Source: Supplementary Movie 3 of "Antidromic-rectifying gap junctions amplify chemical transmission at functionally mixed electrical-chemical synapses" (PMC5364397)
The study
The authors examine how the AVA premotor interneurons communicate with A-type motor neurons, which serve backward locomotion. The two are linked by chemical synapses and gap junctions. The authors disrupt each kind of connection genetically, record from the neurons, and test the worms' escape behaviour.

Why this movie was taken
It is one of a set of nose-touch movies comparing wild type with different knockdown, mutant and rescued worms. This worm carries RNAi against unc-17 (the vesicular acetylcholine transporter, which loads synaptic vesicles with acetylcholine) in AVA only; the opening title card reads "unc-17 RNAi in AVA". Single greyscale view of a worm on an agar surface, with no fluorescent marker shown. In the paper's assay, L4-stage worms were touched on the head with a platinum wire under a stereomicroscope and dorsoventral tail swings during backward movement were counted; that the filmed worm is L4 is assumed. Frame interval and scale are not given; many frames are duplicates.

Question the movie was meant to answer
How does a worm with unc-17 knocked down in AVA move after a touch to the head, compared with wild type?

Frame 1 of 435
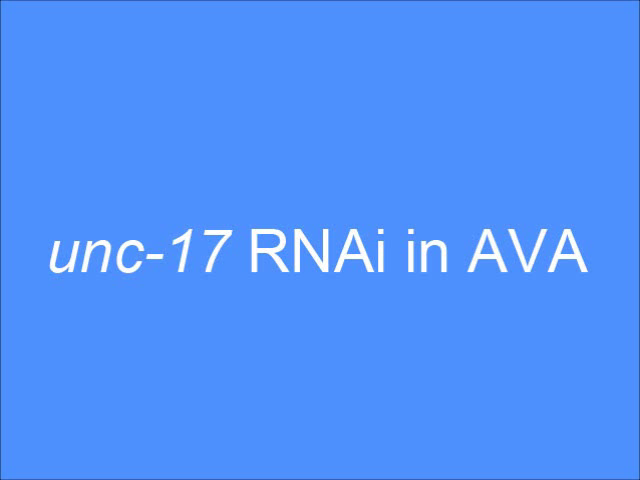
A worm touched on the head normally escapes by backing up, and the circuit for that reversal is what this experiment tests. Mechanosensory neurons in the head excite the premotor interneurons, AVA chief among them, whose axons run the length of the ventral nerve cord. AVA drives the A-type motor neurons (DA and VA), which release acetylcholine onto dorsal and ventral body-wall muscle. GABAergic D-type neurons relax the opposite side, so alternating bends travel from tail to head and push the animal backward. AVA reaches the A neurons by two routes: acetylcholine release, and gap junctions built from innexins (UNC-7 in AVA and UNC-9 in the A neurons, from other work).

Here RNAi targets unc-17 in AVA, so its vesicles should carry less acetylcholine, while the gap junctions and the motor neurons' own transmission onto muscle should be spared. Knockdown may be incomplete. The reversal's vigour, duration and tail swings would then show how much drive the chemical route supplies. A reversal that survives need not mean that electrical coupling suffices: residual release could drive it, other premotor interneurons could contribute, and in other work A neurons oscillate on their own and can propel a worm backward even without premotor interneurons (PMC5780044).

So far only the title card naming "unc-17 RNAi in AVA" is shown; no worm is visible, so its posture, movement and response to touch are still unknown.

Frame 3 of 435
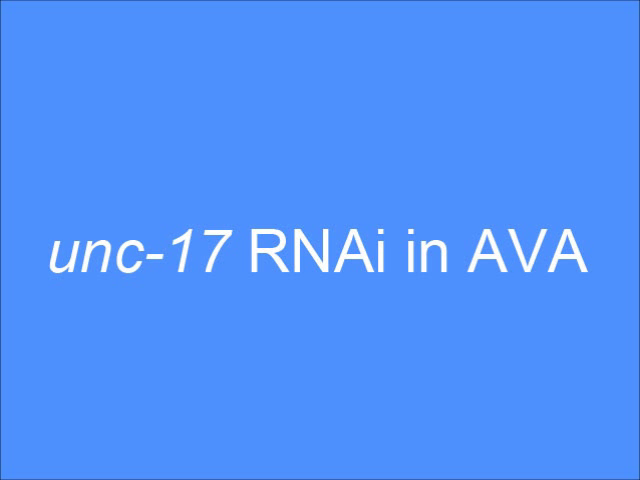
The worm has not yet appeared: the title card naming unc-17 RNAi in AVA is still showing, unchanged, so this interval tells us nothing about how the escape circuit behaves when AVA's vesicles are short of acetylcholine. Whether the animal reverses after a head touch, and how many tail swings it makes, remains open.

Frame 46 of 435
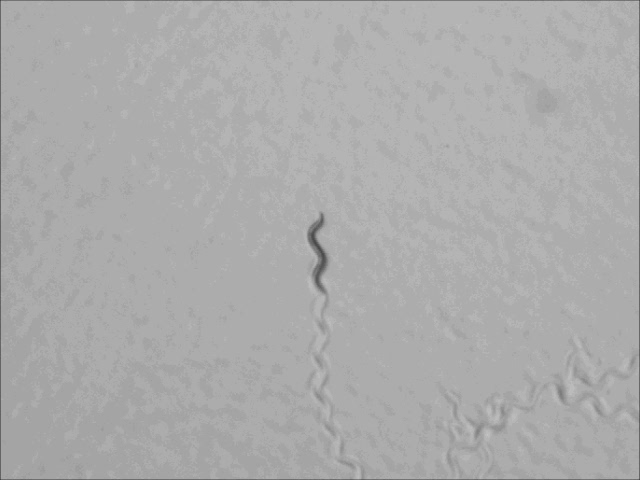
The worm has probably been crawling forward, so its forward circuit seems to work well before any touch is seen. Its body holds alternating dorsal and ventral bends, and a regular wavy groove in the agar leads up to one end while the agar beyond the other end is unmarked. The groove records past travel, and its length suits sustained forward crawling better than a reversal. The unmarked end is therefore probably the head.

In other work, forward crawling depends mainly on AVB premotor interneurons and the B-type motor neurons, which release acetylcholine onto body-wall muscle while D-type neurons relax the opposite side. The smooth bends suggest that motor neuron output to muscle is intact, as expected if the knockdown is confined to AVA. They do not test AVA's own drive to the A-type neurons. No wire or reversal is visible yet, so this serves as a pre-touch baseline.

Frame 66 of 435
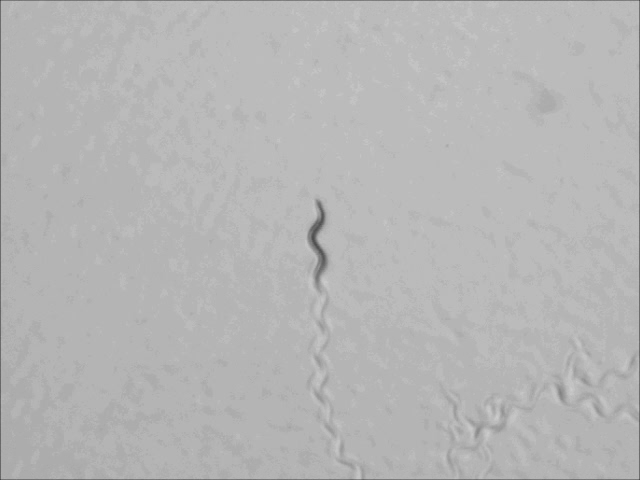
The worm is crawling forward, which confirms that the end facing unmarked agar is the head. That end advances by a little over a tenth of a body length while the tail draws up along the groove. The head first hooks to one side and then extends with a new bend behind it. The mid-body bends stay almost fixed against the agar as the body slides through them, so relative to the animal the wave is travelling from head to tail with little slip.

This matches the normal forward pattern. Head motor circuits start each bend, and the B-type neurons pass it backward, probably aided by their sensing of the bend in the neighbouring segment ahead (shown in other work). AVA is probably quiet at present, so reduced acetylcholine loading there would have little visible effect. No wire has appeared and no reversal has begun, so the escape pathway remains untested.

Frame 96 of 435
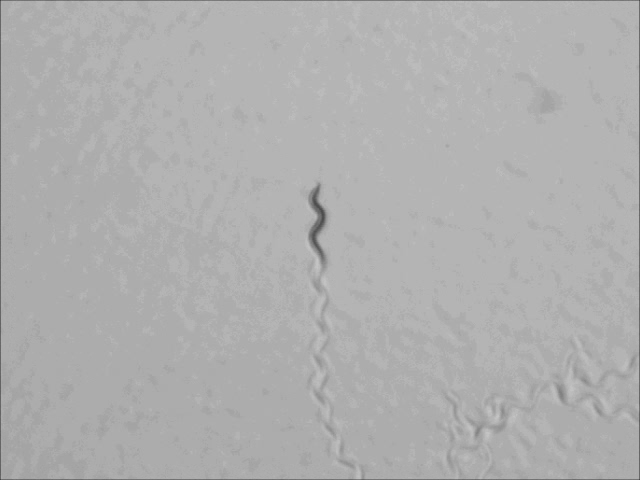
The worm is still crawling forward, and over this interval it completes roughly half an undulation cycle. Its head swings out to one side, pauses little, then bends back toward the other, and the earlier swing becomes a new neck bend just behind it. The bends farther back stay almost fixed on the agar while the body slides through them and the tail leaves more groove. The animal gains about a fifth of a body length, close to the spacing between neighbouring opposite bends. One half-cycle therefore carries it forward by about one bend, with little slip.

From other work, head motor neurons such as SMD and RMD probably set these swings, and B-type neurons relay each bend toward the tail. The steady rhythm suggests that acetylcholine release onto muscle is adequate. No wire or reversal has appeared, so AVA's drive to the A-type neurons is still untested.

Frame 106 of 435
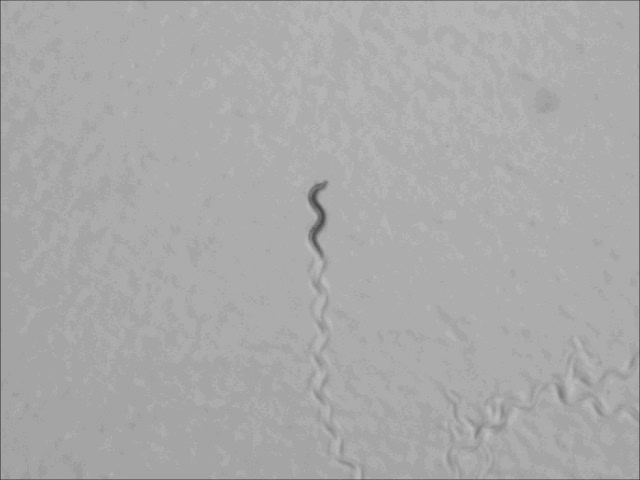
The worm is still crawling forward, now in the bending phase of a head swing. Muscle on one side of the head and neck is contracting, so the head, nearly in line with the path before, hooks sharply sideways. The tip gains almost no ground along the path, yet the tail draws up by a bit under a tenth of a body length and leaves fresh groove behind it. The body is therefore still sliding forward, and its advance at the front goes into the curve of the head. The mid-body bends hold their places on the agar, so slip remains small.

The pace is roughly that of the previous interval, which suggests that drive from B-type neurons to muscle is steady. The deep hook is probably the next bend being started by head motor neurons, not an avoidance response: no wire is visible and the tail has not moved backward. AVA's drive to the A-type neurons is still untested.

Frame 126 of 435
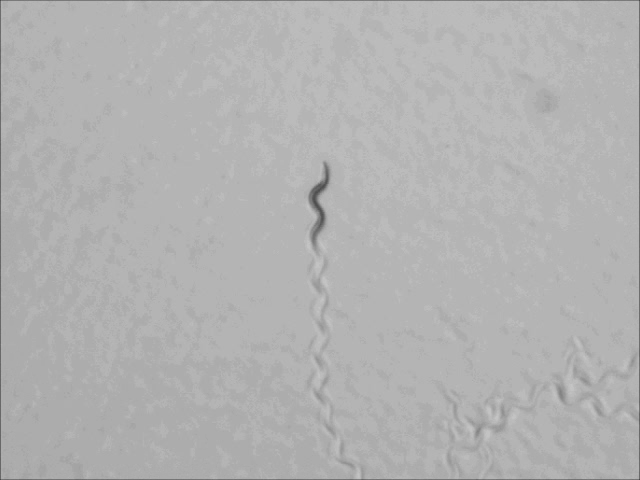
The worm is still crawling forward and has moved from the bending phase of the head swing into the extending phase. Muscle on the opposite side of the head now probably contracts while the previous side relaxes: the tip curls out of its sideways hook until it points along the path again, then pushes ahead as a new, opposite bend forms just behind it. The head gains about a quarter of a body length, while the tail draws up by somewhat less. The extra gain at the front comes from the hook unfolding, as the two deep bends behind it hold their places on the agar.

This supports the earlier reading of the hook as an ordinary undulation rather than avoidance, since the head carried on forward without a pause or withdrawal. Muscle on both sides takes its turn, so the motor neurons' own transmission appears sound. No wire has appeared, leaving AVA's drive to the A-type neurons untested.

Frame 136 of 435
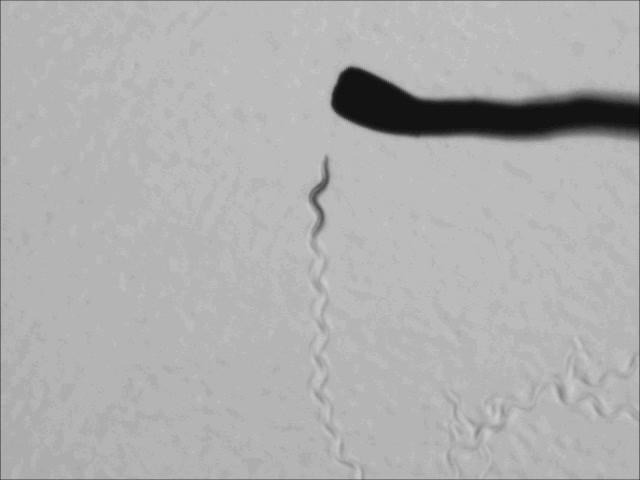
The worm is still crawling forward and has not yet been touched, although the platinum wire has now been brought in ahead of it. The wire's end lies roughly half a body length from the nose. The head extends nearly straight and gains a little under a tenth of a body length, and the tail draws up by about as much while the mid-body bends hold their places on the agar. The forward circuit is therefore probably still in control, at about its earlier pace.

Forward crawling continues as the wire comes in, so its approach has not triggered a visible reversal. That fits a response that needs contact: in other work, nose touch excites sensory neurons such as ASH and FLP, which release glutamate onto the command interneurons, including AVA. This input should be unaffected by the AVA knockdown. AVA's onward drive to the A-type neurons is still untested.

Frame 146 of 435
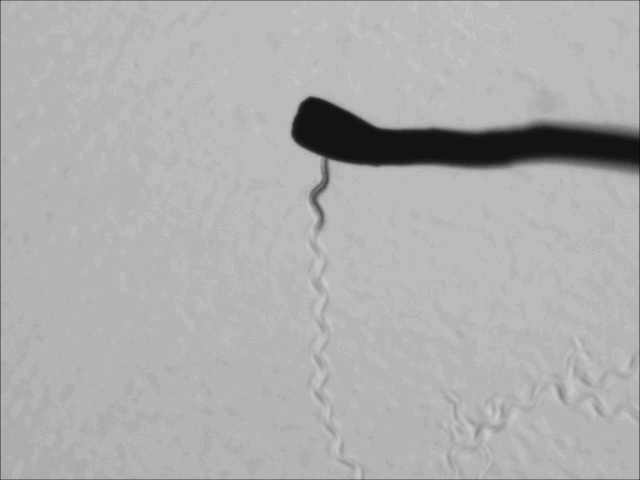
The worm has now probably received the touch, but it has not yet begun to reverse. The wire has been brought to its head and covers the tip of the nose: the body is already broad where it meets the wire's edge, so the tapered nose must lie beneath or against it. Actual contact is inferred, since a wire held just above the animal would look similar. The tail has still drawn up slightly, by under a tenth of a body length, and the mid-body bends hold their places, so the last visible movement is forward.

If contact has been made, force on the nose should be opening mechanosensitive channels in sensory neurons such as ASH and FLP, which in other work depolarise AVA. The absence of backward movement cannot yet be blamed on reduced acetylcholine loading, because contact may be too recent for a response. The direction of the tail's next movement will show whether AVA can recruit the A-type neurons.

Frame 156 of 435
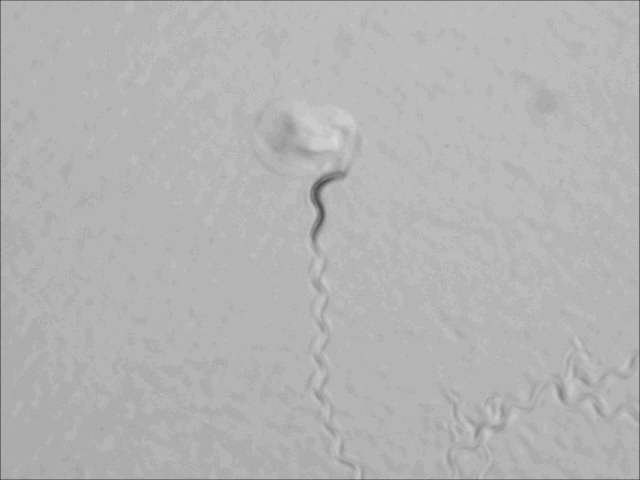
The worm has begun to back away, so AVA with reduced unc-17 can probably still recruit at least some A-type motor neurons. The tail has slid back into its own groove by very roughly a tenth to a fifth of a body length, while the mid-body bends keep nearly the same places on the agar. That fits active backward crawling more than being shoved, though a small push as the wire lifted cannot be excluded. The wire left a dent in the agar where the nose had been, so it did press on the surface, which makes the inferred touch much more likely.

The head, now free at the dent's margin, is bent sharply sideways, either by its own muscle or by the wire.

Residual acetylcholine, AVA's gap junctions, or other premotor interneurons such as AVD and AVE could supply this drive. The retreat so far is less than one undulation cycle, so whether the reversal is sustained is still open.

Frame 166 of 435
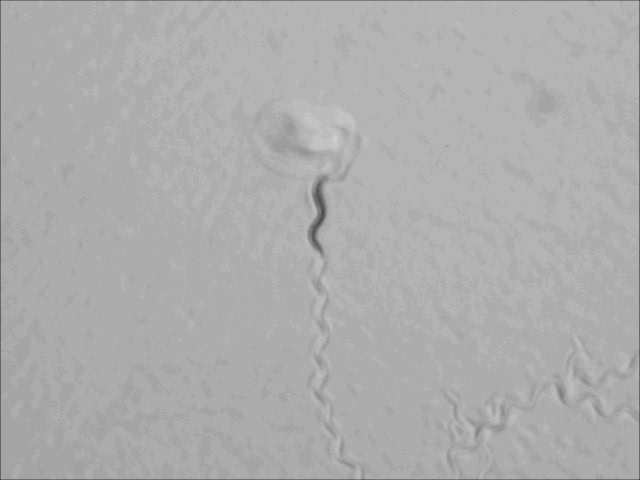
The worm continues to reverse with the wire already gone, so the retreat is actively driven and a lingering push can no longer explain it. The tail slides back by very roughly another sixth of a body length and turns toward the opposite side, consistent with about one tail swing. The two bends ahead of it stay nearly fixed on the agar, so relative to the animal the wave travels from tail to head, as expected when A-type neurons drive the muscle and D-type neurons relax the opposite side.

The head is drawn out of its sideways hook and back into line, leaving a short groove at the dent's rim; passive trailing could account for this as well as its own muscle.

AVA with reduced unc-17 therefore does not prevent backward waves from starting. Gap junctions, residual acetylcholine or parallel premotor input remain possible sources of the drive. The reversal is still short, so its duration, and hence any deficit, cannot yet be judged.

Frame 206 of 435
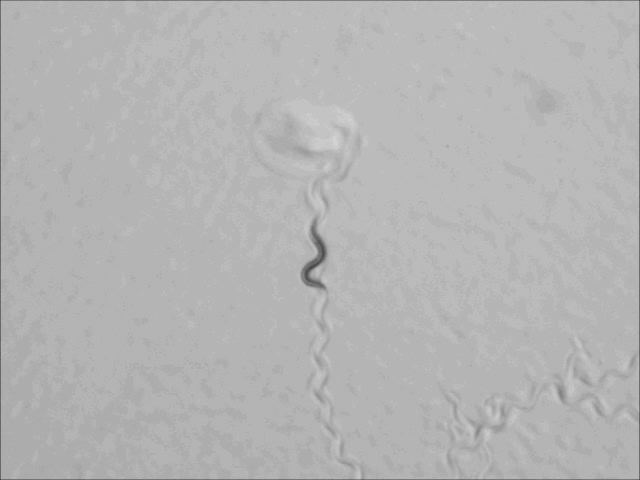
The worm keeps reversing and adds about two tail swings, roughly one full undulation cycle, so its backward rhythm now outlasts the initial recoil. The tail curls to one side, then crosses back to the other. The head withdraws in line by roughly half a body length, leaving fresh groove between itself and the dent. The established bends stay almost fixed on the agar as the body slides back through them, again a tail-to-head wave.

The newest tail bend is much deeper than the old groove, so posterior muscle is actively making bends and not simply being steered along the existing track. Strong output from the posterior A-type neurons probably shapes it, with D-type neurons relaxing the opposite muscle. The wild-type worm in the companion movie bends at least as deeply while reversing, so this depth looks like part of the backward gait and not an effect of the knockdown.

The backward pace per frame is nearly twice that of the earlier forward crawling, so this is a vigorous retreat. Reduced unc-17 in AVA therefore does not block a sustained reversal here. Residual acetylcholine, AVA's gap junctions and other premotor interneurons could each supply the drive, as could the A neurons' own rhythm, which in other work moves worms backward without premotor interneurons (PMC5780044). A milder deficit needs comparison with wild type.

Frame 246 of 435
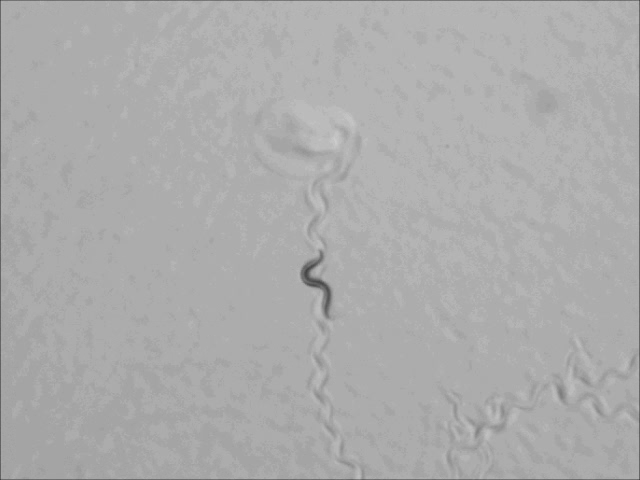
The worm keeps backing but is losing speed, so the drive sustaining its reversal is probably fading. Over the whole interval it retreats by roughly a third of a body length, compared with about half in the previous, equally long stretch. About three fifths of that comes in the first half; the slide then falls to about its forward crawling pace, and at the end the tail barely advances and the head withdraws only slightly.

The deep bend made earlier stays fixed on the agar as the body slides back through it, so the wave still travels from tail to head. The tail sweeps down into one new, shallower bend beside the old groove, completing the swing already under way, and does not cross back. Posterior muscle is thus still making bends, but probably with weaker A-type drive.

The slowing could reflect AVA acetylcholine being too scarce to maintain that drive, or a reversal ending normally as the touch response decays. A brief hesitation within the cycle is also possible. No forward movement is visible yet, so the reversal cannot be called finished.

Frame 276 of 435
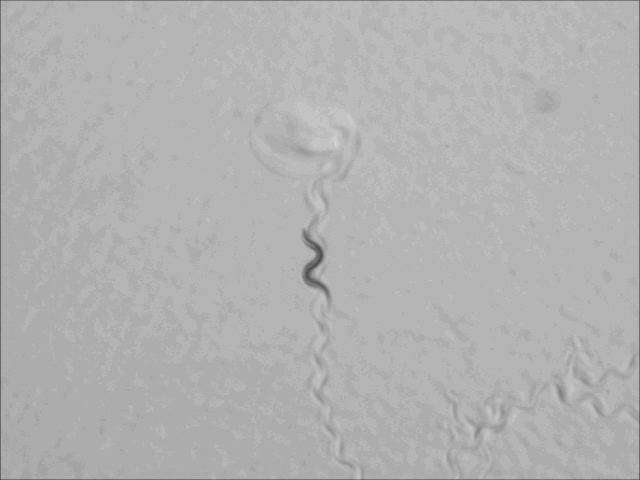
The worm has ended its reversal and is crawling forward again, so control has probably passed from AVA and the A-type neurons back to AVB and the B-type neurons. The switch is prompt, with no lasting standstill: the forward pace is at once close to that before the touch. The head extends by roughly a quarter of a body length, swinging from one side across the old track to a sharp hook on the other and then straightening forward. The tail draws up by nearly a fifth of a body length, and the deep bend stays nearly fixed on the agar as the body slides through it, so the wave again travels from head to tail. The slowing was therefore the end of the reversal.

The escape comprised about three tail swings and a retreat of slightly more than one body length. It ends without a deep turn so far, and the worm heads back toward the touched site. In other work, touch-evoked reversals this short usually end in shallow head bends, whereas those of four or more body bends most often end in an omega turn (PMC3614513). Reduced acetylcholine from AVA could have shortened the backward drive, but a touch response also ends naturally, so one worm's early stop does not identify the cause.

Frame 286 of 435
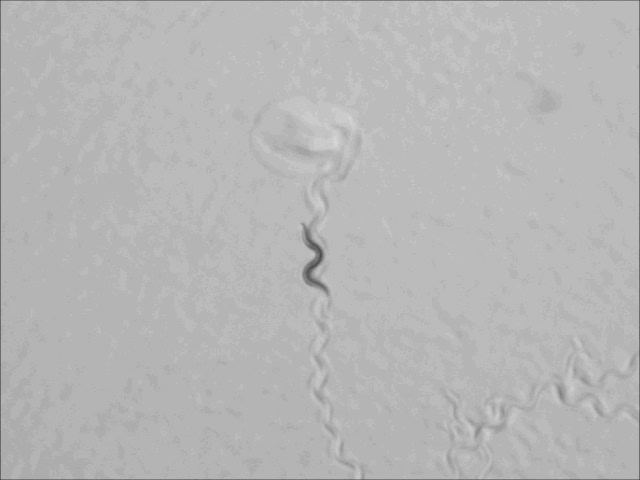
The worm keeps crawling forward, so the switch out of reversal has held, with B-type neurons probably in control and AVA's backward drive probably low. The head extends by a little under a tenth of a body length and the tail draws up by about as much. The two main bends stay fixed on the agar as the body slides through them, so the wave again runs from head to tail with little slip. The pace per frame is close to that before the touch, which suggests that the forward circuit has largely recovered.

The nose now points onto unmarked agar just beside the old groove, so head muscles are probably setting this bend actively, with the groove providing little guidance. It is an ordinary shallow swing so far, with no deep turn away from the touched site. Because AVA is unlikely to be driving this movement, it does not reveal whether low acetylcholine loading shortened the reversal.

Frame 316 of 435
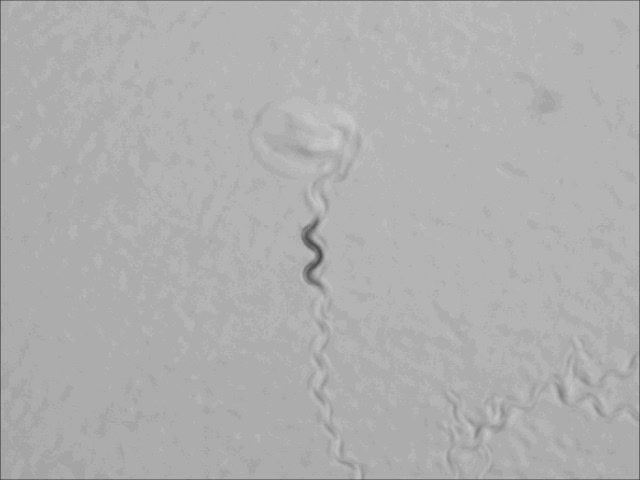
The worm is still in its forward program but advances hesitantly. It first stops, with neither head nor tail gaining ground, and then resumes at the slow end of its earlier forward pace. Head muscle on the opposite side contracts as it restarts, probably driven by neurons such as SMD and RMD, and the nose hooks across and rejoins the old track. The earlier head swing becomes a new neck bend, and the tail draws up by only about a tenth of a body length in total. The bends behind the neck stay fixed on the agar, so the wave still travels from head to tail without obvious slipping.

Before the touch, a half-cycle of similar length in frames carried the worm about twice as far, mostly because of this one stop. Lingering competition between the backward and forward premotor circuits, or caution near the touched site, could explain it, and so could an ordinary pause. No second reversal or deep turn appears, so the pause does not reveal how well AVA drives the A-type neurons.

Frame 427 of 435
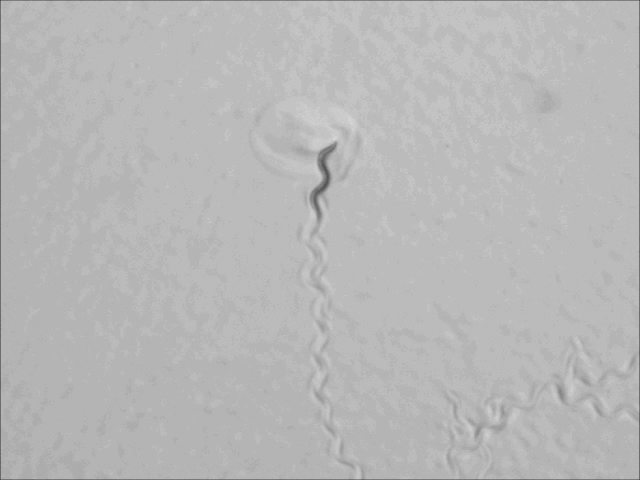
The worm has regained steady forward crawling, so the hesitation was brief and B-type neurons have probably resumed sustained drive to body-wall muscle. Head and tail both advance by close to a body length along the track, without a stop or backward step, at or slightly above the pre-touch pace per frame. The head bends to alternate sides as it goes, the bends are slightly shallower than just after the reversal, and the anterior body has crossed the dent's rim into the agar pressed by the wire.

Entering the dent weakens the idea that caution near the touched site caused the pause; lingering competition between backward and forward circuits remains possible. The nose points sideways inside the dent, probably as an ordinary head swing or guided by its surface, and no deep turn occurred on the way.

So AVA with reduced unc-17 allowed a retreat of about three tail swings and a return to forward crawling. Whether that retreat was shortened still needs wild-type comparison, and it cannot separate gap junctions from residual acetylcholine, parallel premotor input or the A neurons' own rhythm.

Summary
In other work, head touch excites AVA, which drives A-type motor neurons through acetylcholine and gap junctions. Those neurons excite body-wall muscle, while D-type neurons relax the opposite side, so bends travel from tail to head. Here unc-17 RNAi should leave AVA's vesicles short of acetylcholine.

The worm crawled forward with regular head-to-tail waves (frames 46–136), so motor output to muscle looked sound. The wire covered its nose at frame 146. By 156 the worm was backing up with the wire gone, and through 206 it retreated at nearly twice its forward pace, curling its tail into a bend deeper than its forward ones. It slowed by 246, having retreated slightly more than one body length in about three tail swings. By 256 it was already crawling forward again, probably under AVB and B-type control. It stopped briefly around 286–296, then advanced steadily, and by 427 its head had entered the dent left by the wire. Frame numbers are given because the frame interval is unknown.

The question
After the touch, this worm makes a coordinated but short reversal (156, 166, 206, 246), then goes straight back to forward crawling. AVA unc-17 knockdown therefore does not abolish the escape in this animal. The wild-type worm in the companion movie (Supplementary Movie 2) escapes more strongly: it backs about two body lengths in roughly five or six tail swings, makes a deep omega turn and leaves in a new direction. It also backs about one and a half times as fast, if both movies share the same frame timing. The shorter, slower retreat here is what weaker chemical drive from AVA to the A neurons would predict. That remains one touch to one animal of each kind, with unknown force and knockdown extent, so the movies illustrate a deficit but do not establish one. They also cannot tell what sustains the remaining reversal: residual acetylcholine, gap junctions, parallel premotor input, or the A neurons' own rhythm, which in other work moves worms backward without premotor interneurons (PMC5780044).

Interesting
First, the tail bend formed during reversal (206, 246) is much deeper than the forward bends before touch, yet the wild-type worm bends at least as deeply while reversing. Bend depth therefore seems to survive the knockdown while pace and duration fall. A neurons may set bend depth largely by themselves, with AVA deciding how fast and how long they run; this is a guess. Calcium imaging of posterior DA and VA neurons in both genotypes, with curvature measured, would test it.

Second, the worm returns along its track into the touched site, and no deep turn occurs. In other work, touch-evoked reversals of four or more body bends most often end in an omega turn, and shorter ones in shallow head bends (PMC3614513). Stopping early may therefore also cost this worm its change of direction, though the groove may have guided it. Confidence is moderate. Scoring turns against reversal length across genotypes, on fresh agar, would test it.

Third, forward crawling stops once (286–296) before it recovers, and it never becomes much faster than before the touch, whereas the wild-type worm leaves its turn markedly faster than it arrived. Backward and forward circuits may still compete, a weak escape may arouse the animal less, or this may be ordinary variation. Confidence is low. Imaging AVA and AVB calcium together in freely moving worms would show whether both stay active.

